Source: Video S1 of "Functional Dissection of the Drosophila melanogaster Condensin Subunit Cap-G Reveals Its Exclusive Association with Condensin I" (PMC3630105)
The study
Condensins are multi-subunit protein complexes involved in shaping mitotic chromosomes. The authors tag individual condensin subunits with fluorescent proteins, film them in living fly embryos, and test which subunits form complexes with each other.

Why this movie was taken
It is part of the basic description of where the different subunits are during the cell cycle. It shows a living syncytial blastoderm embryo (nuclei in a shared cytoplasm) going through mitosis 12. The embryo expresses EGFP-Cap-D2, a condensin I subunit under its own genomic regulatory sequences, and His2Av-mRFP, a tagged histone variant that marks chromatin. Left panel: EGFP alone, in grey. Right panel: merge, EGFP-Cap-D2 green and His2Av-mRFP red. Single confocal planes; the methods give 18 or 20 s between images, and the printed clock (min:sec) runs from 00:00 to 13:48. No scale bar is printed in the frames shown.

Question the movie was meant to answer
Where is EGFP-Cap-D2 relative to chromatin as the nuclei go through a division cycle, and does its distribution change over time?

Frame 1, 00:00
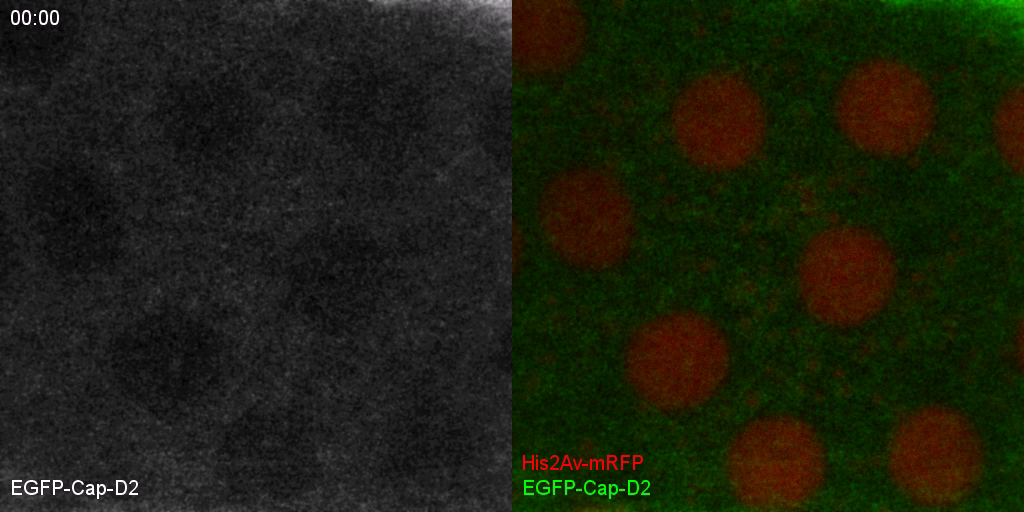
This embryo is a syncytium: its nuclei share one cytoplasm and divide almost in step, driven by maternally supplied proteins, with short cycles of S phase and mitosis and no real gap phases. At each mitosis, Cdk1 activity rises, interphase chromatin is compacted into chromosomes, and sister chromatids are resolved and separated. Condensin I helps with this. It is a ring-like ATPase built from SMC2 and SMC4, a kleisin (Barren/Cap-H) and two HEAT-repeat subunits, Cap-G and Cap-D2. In vertebrate cells, condensin I is mainly cytoplasmic in interphase and gains full access to chromosomes once the nuclear envelope breaks down (PMC6028534). The movie asks when and where the fly Cap-D2 meets chromatin, with His2Av marking the DNA.

The nuclei are now in interphase, before mitosis 12: His2Av fills each round, smooth-edged nucleus almost evenly, with no condensed threads, so the chromatin is still decondensed and the envelope is probably intact. Cap-D2 is spread through the cytoplasm and is weaker inside the nuclei, which appear as faint dark discs in the EGFP channel. Every nucleus holds only about 70% of the signal in the cytoplasm around it, so the nuclear envelope probably limits Cap-D2's access to DNA. Background is included in that figure, so the size of the remaining nuclear pool is uncertain, and it may be substantial.

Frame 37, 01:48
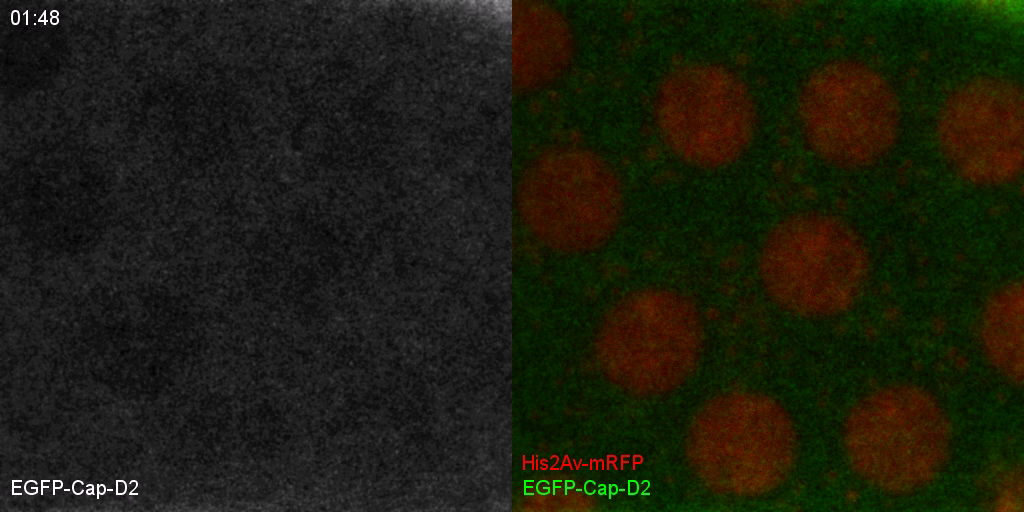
The nuclei are still in interphase or at most very early prophase, and the difference in Cap-D2 between nucleus and cytoplasm is shrinking. The dark discs in the EGFP channel fade gradually: nuclear signal rises from about 70% to about 80% of the surrounding cytoplasm. Every nucleus still holds less than the cytoplasm, with the clearest exclusion left in a few nuclei on one side of the field. Some Cap-D2 is therefore probably entering the nuclei, perhaps through altered transport or pore permeability as mitosis nears. It is not yet concentrated on chromatin, and a shift in focal plane could exaggerate the loss of contrast.

The nuclei also widen steadily, most by about 5–10%, consistent with continued import of protein and water, although a plane nearer their equators would look similar. His2Av stays confined within smooth, round outlines, so wholesale envelope breakdown is unlikely to explain the change. Its texture becomes slightly uneven late on, perhaps the first sign of condensation, but no threads are resolved.

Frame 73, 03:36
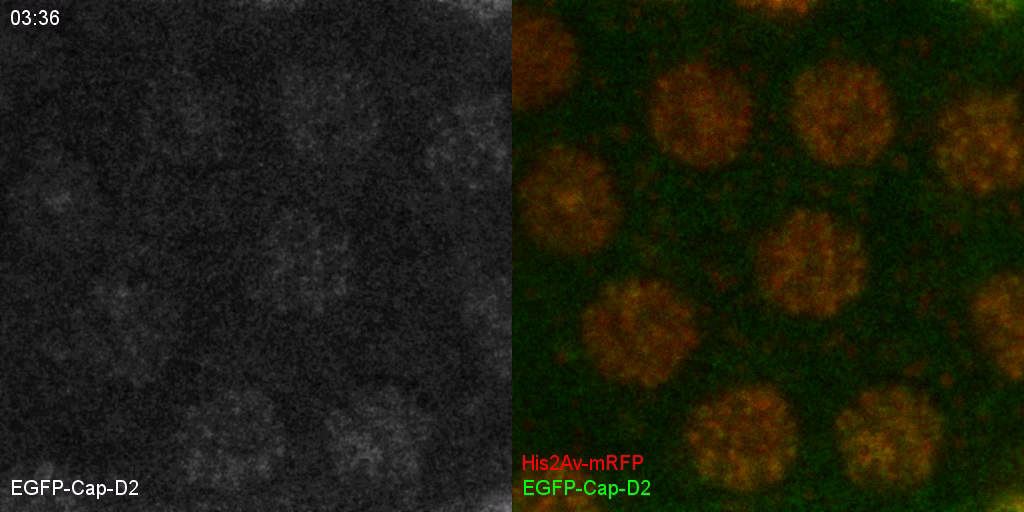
The nuclei are now in prophase, and Cap-D2 has reversed its distribution: it is now enriched on condensing chromatin. Nuclear and cytoplasmic signals become equal between 02:24 and 02:42. By 03:00 Cap-D2 exceeds the cytoplasm in every nucleus, and by 03:36, at about 1.4 times the cytoplasm, it forms a patchy, thread-like pattern matching that of His2Av, while the cytoplasm dims by about a tenth. This favours real entry over the focus effect considered earlier. In a late-starting nucleus at the left, the strongest early Cap-D2 signal, from about 03:18, is a single focus on the brightest His2Av patch, perhaps heterochromatin.

Simple equilibration would stop at equal concentrations, so chromatin is probably binding and retaining Cap-D2, perhaps after Cdk1 phosphorylation of condensin. Active import could contribute. His2Av remains within round territories whose edges become slightly scalloped, suggesting chromosomes near the envelope and loading before full breakdown, though no envelope marker confirms this.

Loading is not quite synchronous: the nuclei that kept Cap-D2 out longest also tend to lag here, as expected if a mitotic wave of Cdk1 activity is crossing the embryo.

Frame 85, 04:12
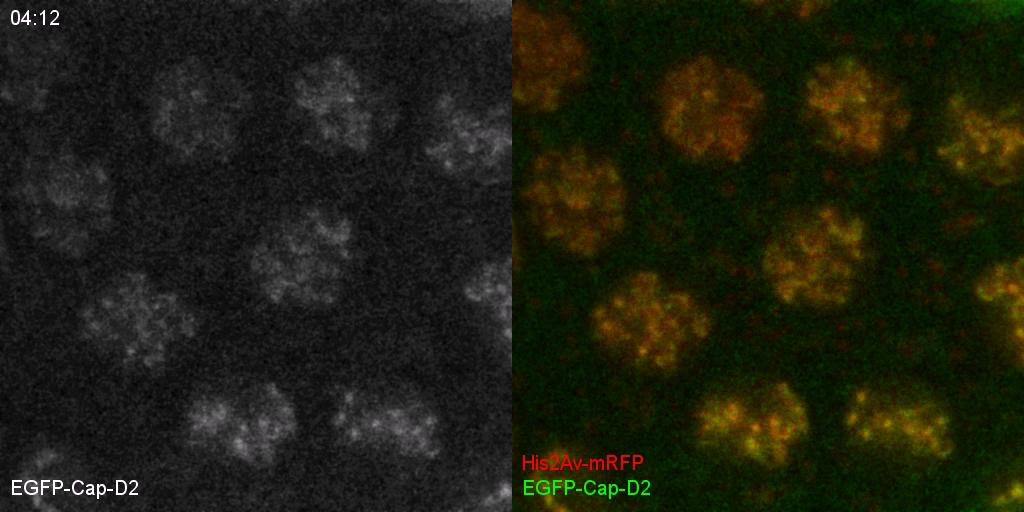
The nuclei are passing from prophase into prometaphase, and Cap-D2 loading has sped up sharply. In 36 s it goes from a faint pattern to bright clumps and threads overlapping His2Av. Compaction alone would concentrate both markers equally, but Cap-D2 gains relative to His2Av, so more condensin is probably binding per unit of chromatin.

In the most advanced nuclei, chromosomes abandon the round territory: by 03:54 it is notched, and by 04:12 one nucleus holds a band of chromosomes and its neighbour is indented. Spindle microtubules are probably now reaching the chromosomes. In fly embryos the envelope first opens near the spindle poles, which would also admit more cytoplasmic Cap-D2, though neither envelope nor spindle is labelled.

These nuclei showed enrichment while still round, supporting loading before full breakdown. The laggards at 04:12 resemble the leaders roughly 20–40 s earlier, so the mitotic wave persists.

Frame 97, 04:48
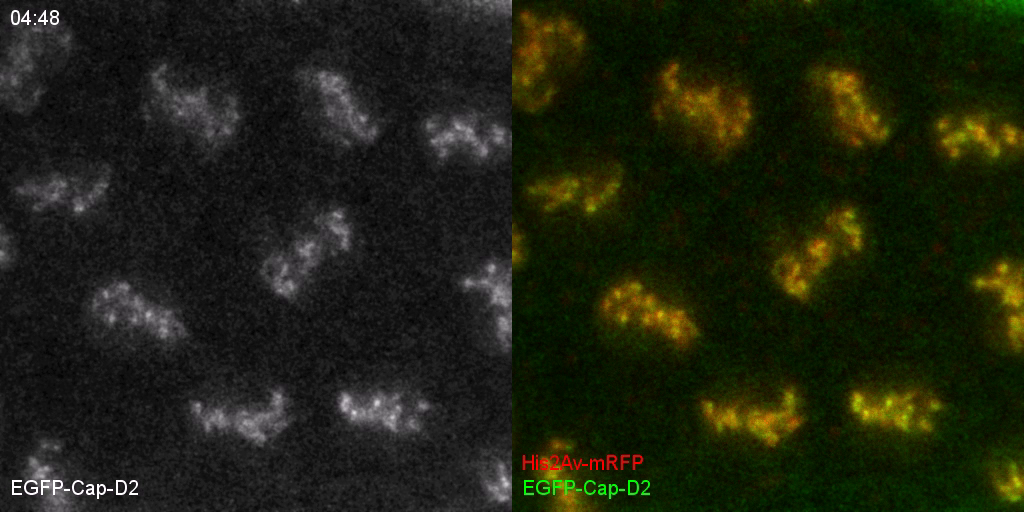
The nuclei are now in prometaphase to early metaphase: spindles are probably gathering the chromosomes toward their midplanes. Chromosome sets that were round at 04:12 become notched by 04:30 and mostly ragged bands by 04:48. Indentation from opposite sides, seen best in the central and lower-left nuclei, fits microtubules entering from two poles. Bands lie at different angles, as expected if each nucleus builds its own spindle. Their uneven edges suggest that alignment is unfinished.

Cap-D2 follows the chromosomes throughout and still gains relative to His2Av, especially in late starters, so loading continues during congression. Its bright spots could be condensin-rich regions, perhaps near centromeres, or simply overlapping chromosomes; without a centromere marker the two cannot be separated. A faint Cap-D2 haze beside some bands may be unbound protein around the spindle or out-of-focus chromatin.

The slowest nuclei are still broad and notched at 04:48, like the leaders at 04:12, so a lag of about 36 s persists, though one late nucleus has largely caught up.

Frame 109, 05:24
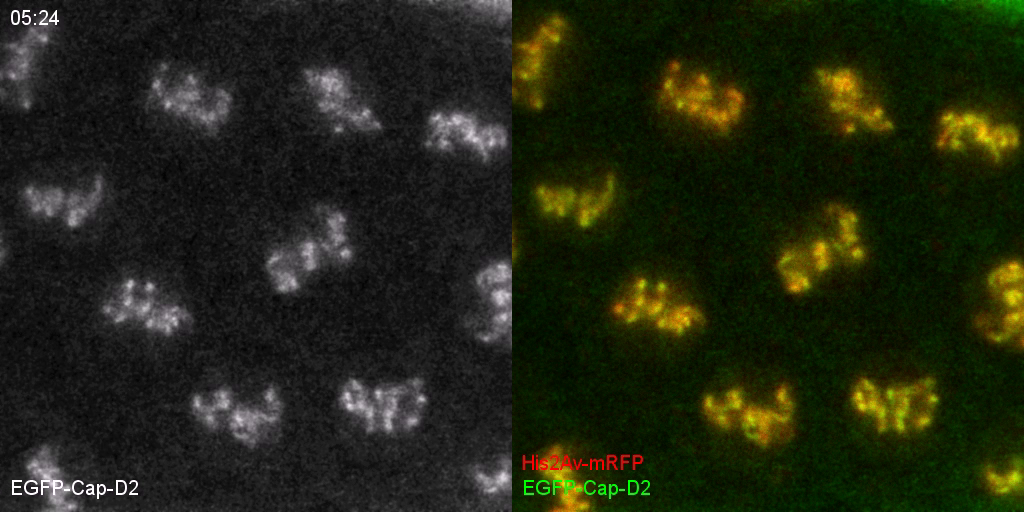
The chromosomes are still in prometaphase, jostling on the spindles as they shorten and thicken. The late starters change most: the two broad sets near the upper left draw into narrower bands by 05:24, so congression continues there and the lag shrinks. In the earlier nuclei, the bands contract slightly lengthwise but do not flatten into tight plates. Instead, separate rods emerge, clearest in the lower-right nucleus, where several lie across the band. These are probably compacted chromosomes or arms pulled and pushed by microtubules. No sister sets have separated, and "early metaphase" at 04:48 was probably premature.

Cap-D2 runs along these rods, not only in isolated spots, consistent with condensin I acting along chromosome arms. Its signal still rises relative to His2Av in several nuclei, but less dramatically than around 04:12, so loading may be nearing a plateau. The brightest knobs remain ambiguous: centromere-proximal enrichment or chromosomes seen end-on.

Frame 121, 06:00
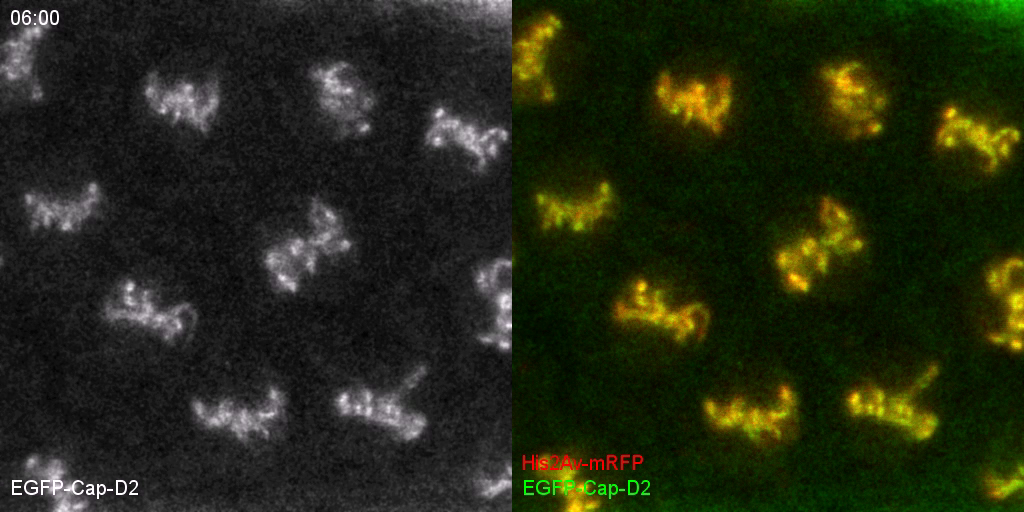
Spindles are now drawing their chromosomes into line, bringing several nuclei from prometaphase close to metaphase. The change is clearest in the two lower nuclei: in the right-hand one, rods that lay across the band at 05:24 collapse by 05:42 into a narrow row, which straightens by 06:00. One long arm stays projecting from it in both later frames. Its neighbour flattens with its ends turned up, and the left-central nucleus carries a curled arm. Centromeres are probably held near the midplane by balanced kinetochore pulling while long arms trail or are pushed poleward by microtubules. The central and upper-right nuclei remain looser, and no sister sets have separated.

Cap-D2 coats the projecting arm along its visible length, strong support for arm-wide binding. Its bright knobs lining up along the plate would fit centromere-proximal enrichment, but overlap could do the same. Cap-D2 relative to His2Av changes little, consistent with a loading plateau; the upper-left late starter still has proportionally less.

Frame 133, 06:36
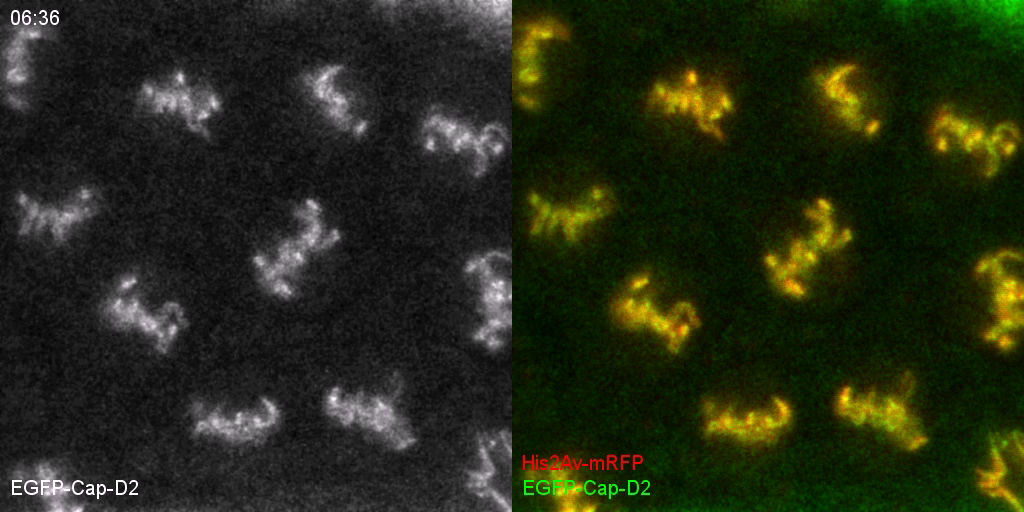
Most nuclei are now in late prometaphase or metaphase, and the first may be starting anaphase. The laggards keep aligning: the upper-right set closes from a loose cluster into a narrow crescent, and the central set loses its open loops and becomes a more continuous band. Arms still stick out from several plates, so centromeres are probably being held near the midplane while the arms stay mobile.

In the lower-right corner, a partly visible nucleus changes from a compact patch at 06:18 to splayed, stretched threads at 06:36. Trailing arms of separating sisters would look like this, as would arms of an unsplit plate coming into view; two sister sets are not yet resolved. Its neighbour's plate also broadens and blurs, perhaps an early sign of separation, while its projecting arm dims, retracting or leaving focus.

Cap-D2 remains along these stretched threads and on every plate, so no general release is visible.

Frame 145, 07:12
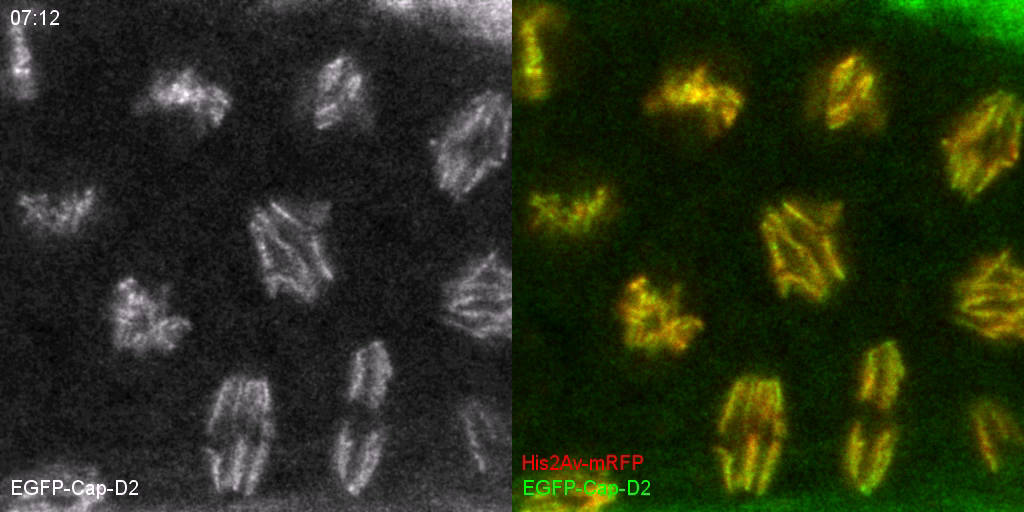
The nuclei are entering anaphase in a wave: the anaphase-promoting complex has probably triggered separase to cut cohesin, freeing sister chromatids to move poleward. The lower-right plate becomes parallel threads by 06:54 and two sister sets with a clear gap by 07:12. Its left neighbour follows within about 18 s, its arms still nearly meeting at the midzone. The central and right-edge nuclei are now stretching, while the left-hand ones remain at or near metaphase, preserving the earlier lag. This makes anaphase the better reading of the corner nucleus at 06:36.

The arms straighten along the spindle axis, as expected when kinetochores lead and arms trail through viscous cytoplasm. Cap-D2 stays along these threads, so condensin I is not released when cohesion is lost; it probably helps arms resolve and recoil. In the separated sets, poleward ends look modestly richer in Cap-D2 than trailing ends, hinting at centromere-proximal enrichment. The two markers overlie each other on the moving threads, so movement between exposures is an unlikely cause, but the bias is small and there is no centromere marker.

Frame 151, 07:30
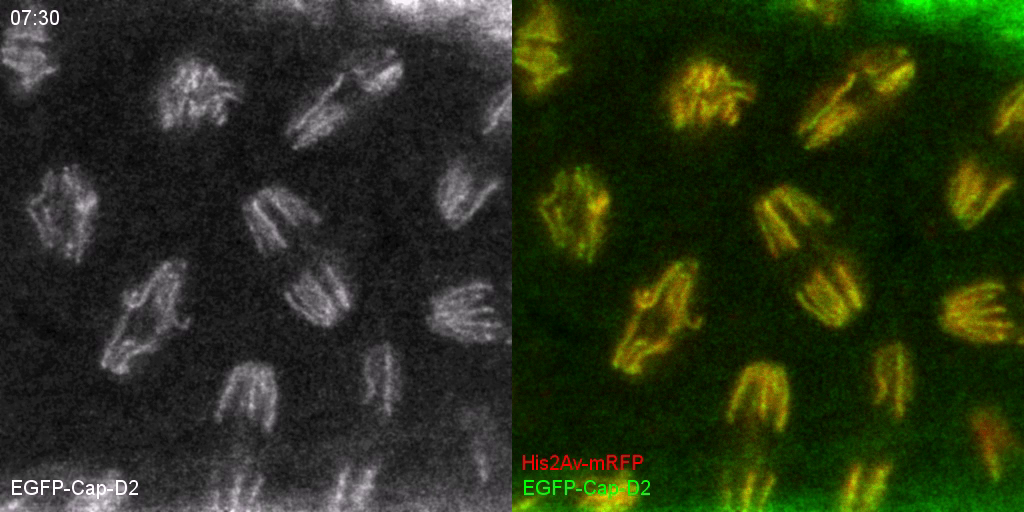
Anaphase is sweeping through the rest of the field, and in the leading nuclei, shortening kinetochore fibres and spindle elongation are probably pulling the sister sets apart. The central nucleus was one stretched bundle at 07:12; it now has two sets with a clear gap. Its chromatids converge poleward while their free ends splay toward the midzone, as expected when centromeres lead and arms trail. The upper-right nucleus has nearly caught up, but a long arm still reaches across its gap, so separation finishes last along arms. The left-hand laggards are just stretching and opening in the middle, so the wave persists.

Cap-D2 still coats the chromatids, including that lagging arm, consistent with condensin I helping to untangle and recoil arms. The poleward Cap-D2 bias noted at 07:12 varies between sets and is absent in several, weakening the centromere interpretation. The lower-right corner set, the first to enter anaphase, now has little Cap-D2 relative to His2Av over its poleward mass but keeps it on a trailing arm, at more than twice the ratio. Release is therefore probably beginning in this most advanced set, from its poleward side, although its blurred focus could contribute.

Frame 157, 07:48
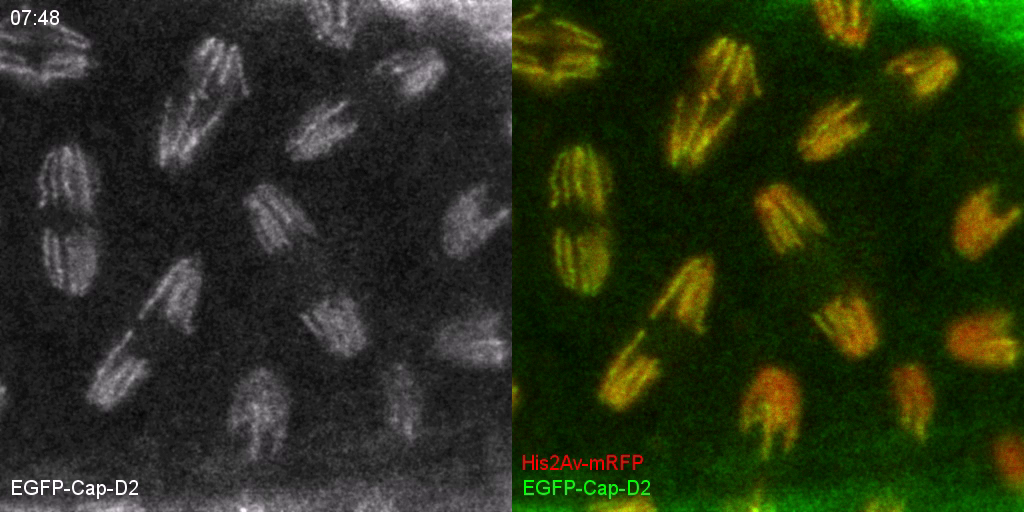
Condensin I is probably starting to leave the chromosomes of the leading nuclei in mid to late anaphase. In the lower and right-edge sets, Cap-D2 dims and its threads blur while His2Av stays strong. The left-hand laggards, at an earlier stage, keep sharp Cap-D2-rich threads. This stage dependence strengthens the early release suggested at 07:30, though focus may contribute.

The loss is uneven: poleward chromatin now has proportionally less Cap-D2 than the trailing arms, about half as much per unit of His2Av in the lower-middle set. This reverses the poleward enrichment suggested at 07:12. Unloading may begin near centromeres as Cdk1 activity falls and phosphatases act, while arms still untangling keep their condensin. The less advanced left-hand sets lack this gradient, and both markers still coincide on their moving threads, so poleward movement between exposures is an unlikely cause.

Meanwhile the central sets move farther apart, and the left-hand nucleus goes from stretched to two separated sets. Below it, two long, Cap-D2-coated arms still nearly meet across the midzone, so arm separation is finishing last there. The upper-left nucleus is only now splitting.

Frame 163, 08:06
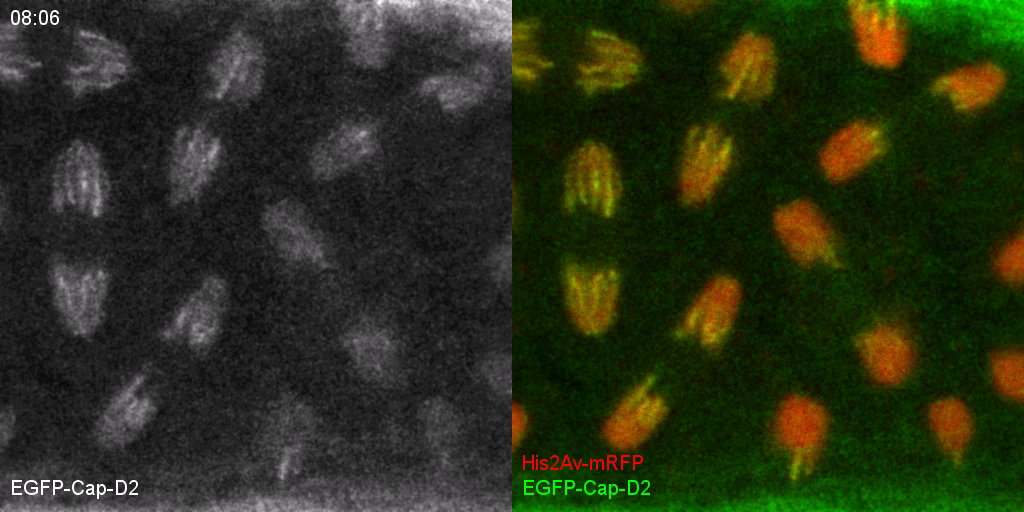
Condensin I is now leaving the chromosomes in a wave that follows anaphase. In the central and right-hand nuclei, Cap-D2 fades toward the cytoplasmic level within 18 s while His2Av stays strong, so protein is coming off chromatin that remains in view. The left-hand laggards, earlier in anaphase, still carry sharp Cap-D2-coated threads.

Release again appears to run from the poleward side outward: in the lower-middle and central sets, the main mass has lost most of its Cap-D2, but the trailing arm tips keep it. The left-hand sets, nearly even 18 s ago, now show the start of the same gradient: their tips carry about one and a half times as much Cap-D2 per unit of His2Av as their poleward chromatin, against two- to more than threefold in leaders. The gradient therefore deepens with progress through anaphase rather than marking one place in the field. Falling Cdk1 activity and phosphatases probably drive unloading, perhaps starting nearer the poles.

Meanwhile arms shorten into the leading sets, which become compact, smooth masses. The two long arms at lower left no longer span the midzone, and the upper-left nuclei have now split, so arm separation is finishing there too.

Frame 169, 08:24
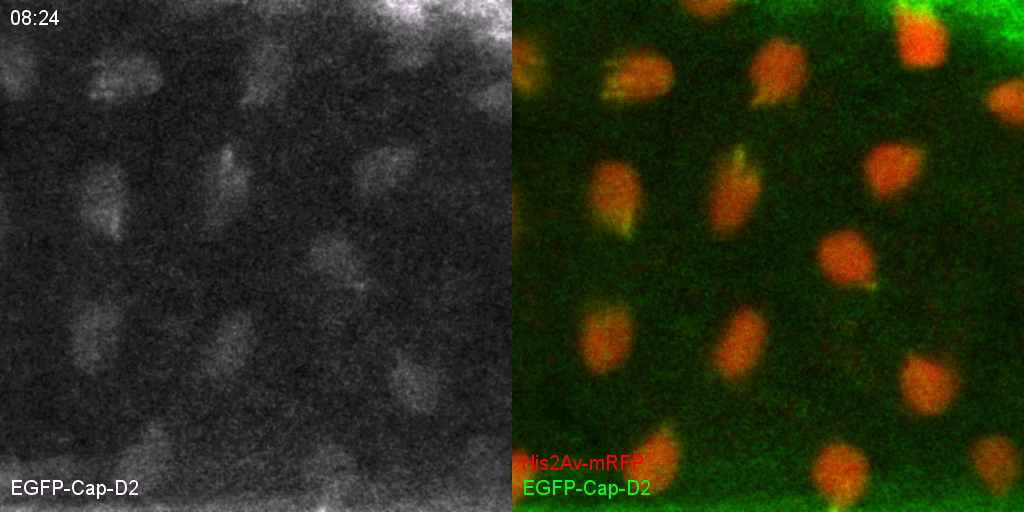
Condensin I release has now reached the late starters, and nearly all nuclei are approaching telophase. The left-hand sets change most: sharp, Cap-D2-coated threads at 08:06 become a dim haze within 18 s, while His2Av stays strong. Such a fast switch fits dephosphorylation of condensin or its chromatin sites as Cdk1 activity falls, rather than slow dilution. The upper-left sets, where release was only beginning a moment ago, now keep Cap-D2 mainly on their trailing tips, as the leaders did earlier. This supports poleward-to-tip unloading: the last arms to retract probably also lose condensin last.

Release is far from complete, because chromatin still averages about 1.7 times the cytoplasmic Cap-D2 level. The cytoplasm has brightened by roughly a third since sisters began to separate, consistent with Cap-D2 returning to it, although a change of focal plane could contribute.

Arms shorten into smoother, rounder chromatin masses, and several sister pairs move farther apart, probably by spindle elongation. The nuclei also shift together in one direction while spreading apart, suggesting cytoplasmic flow or a stretching cortex, separate from poleward transport.

